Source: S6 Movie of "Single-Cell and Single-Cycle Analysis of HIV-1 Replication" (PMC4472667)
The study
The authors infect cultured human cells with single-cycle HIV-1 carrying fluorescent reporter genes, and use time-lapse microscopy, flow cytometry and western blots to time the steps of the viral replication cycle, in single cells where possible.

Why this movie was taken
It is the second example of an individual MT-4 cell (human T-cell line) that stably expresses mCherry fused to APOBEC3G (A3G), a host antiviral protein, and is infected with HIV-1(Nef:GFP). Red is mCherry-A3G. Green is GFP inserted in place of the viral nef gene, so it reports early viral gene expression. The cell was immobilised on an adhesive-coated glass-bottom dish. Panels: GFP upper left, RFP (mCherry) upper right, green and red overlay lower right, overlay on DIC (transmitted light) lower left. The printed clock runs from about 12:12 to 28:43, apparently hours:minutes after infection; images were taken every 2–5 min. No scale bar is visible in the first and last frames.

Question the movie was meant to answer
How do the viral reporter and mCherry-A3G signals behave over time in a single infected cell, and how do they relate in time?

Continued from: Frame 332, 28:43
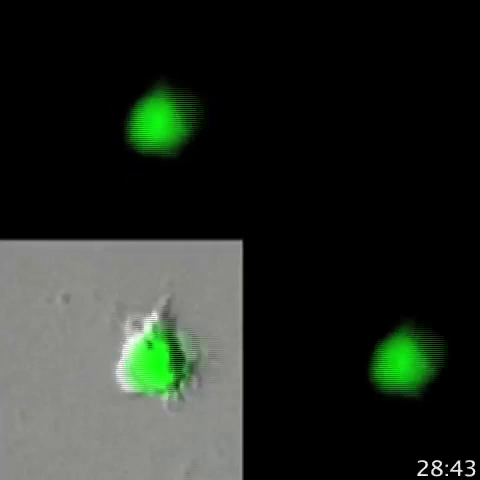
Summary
HIV-1 must remove A3G, a cytoplasmic deaminase that would otherwise enter new virions and mutate their DNA in the next cell. Vif is known to do this by recruiting a ubiquitin ligase that sends A3G to the proteasome. Because Vif mRNA is incompletely spliced and needs Rev for export, Vif should follow the early, nef-position GFP. This MT-4 cell behaved accordingly. From 12:12 to about 15:30 it held abundant A3G and no detectable GFP. GFP became barely visible around 15:35, was clear at 16:06 and rose steeply to about 17:50. A3G fell to roughly half by 16:29, dropped fast after 17:12, and was undetectable from about 18:11 until 28:43. GFP went on accumulating more slowly after that, with a nearly flat stretch around 21–24 h, to a maximum near 27:45. Throughout, the cell repeatedly extended lobes and processes, rounded up and made occasional short steps in changing directions. GFP brightness also rose and fell with rounding and spreading, probably through changing thickness. The cell neither divided nor visibly died.

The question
The movie answers clearly for order, partly for timing and cause. Viral expression comes first and lasting A3G loss follows: A3G alone (12:12–15:30), both signals together (15:35–18:06), then GFP alone (18:11–28:43; see 20:41, 24:28 and 28:43). Loss was complete to the eye about two and a half hours after GFP became visible. When the decline started is less certain, because shape and focus also altered A3G brightness, and GFP maturation delays its appearance. The study's first example cell shows the same order, with roughly three and a half hours between the two events, so the interval varies. In a cell carrying the late MA-GFP reporter instead, A3G disappears while MA-GFP is only just becoming visible, which fits A3G removal before Gag builds up. The sequence fits Vif-driven degradation, but Vif was not imaged and none of these movies is a Vif-deficient control. Display intensities are uncalibrated, so neither rates nor a typical interval can be derived.

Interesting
GFP kept accumulating after A3G was gone: summed over compact cell shapes, it rose by more than half between about 18:30 and 27:30. The early-gene reporter was therefore probably still being made long after Rev should have begun exporting incompletely spliced RNAs. GFP stability hides the actual rate, and display clipping and shape blur the late values. A short-lived GFP with single-molecule RNA FISH for both RNA classes would test it.

The cell kept probing and stepping for over ten hours after losing A3G. In other work, Nef inhibits T-cell migration (PMC4594015) and disturbs lamellipodia, which a nef-deleted virus largely restores (PMC13170354); replacing nef may have spared motility here. The persistent motility is clear, its link to Nef speculative. Tracking cells infected with matched Nef-positive and Nef-negative reporter viruses, alongside uninfected cells, would test it.

No division occurred in about 16.5 hours. Vif and, if this virus retains it, Vpr disturb the cell cycle. Vif was long thought to block cells at G2/M, but live imaging in other cell lines instead found a long arrest in mitosis (PMC11906157). The repeated, brief rounding here does not look like a long mitotic arrest, and this window may simply be shorter than one cell cycle, so confidence is low. A chromatin marker or FUCCI reporter, with Vif and Vpr mutants, would distinguish these.

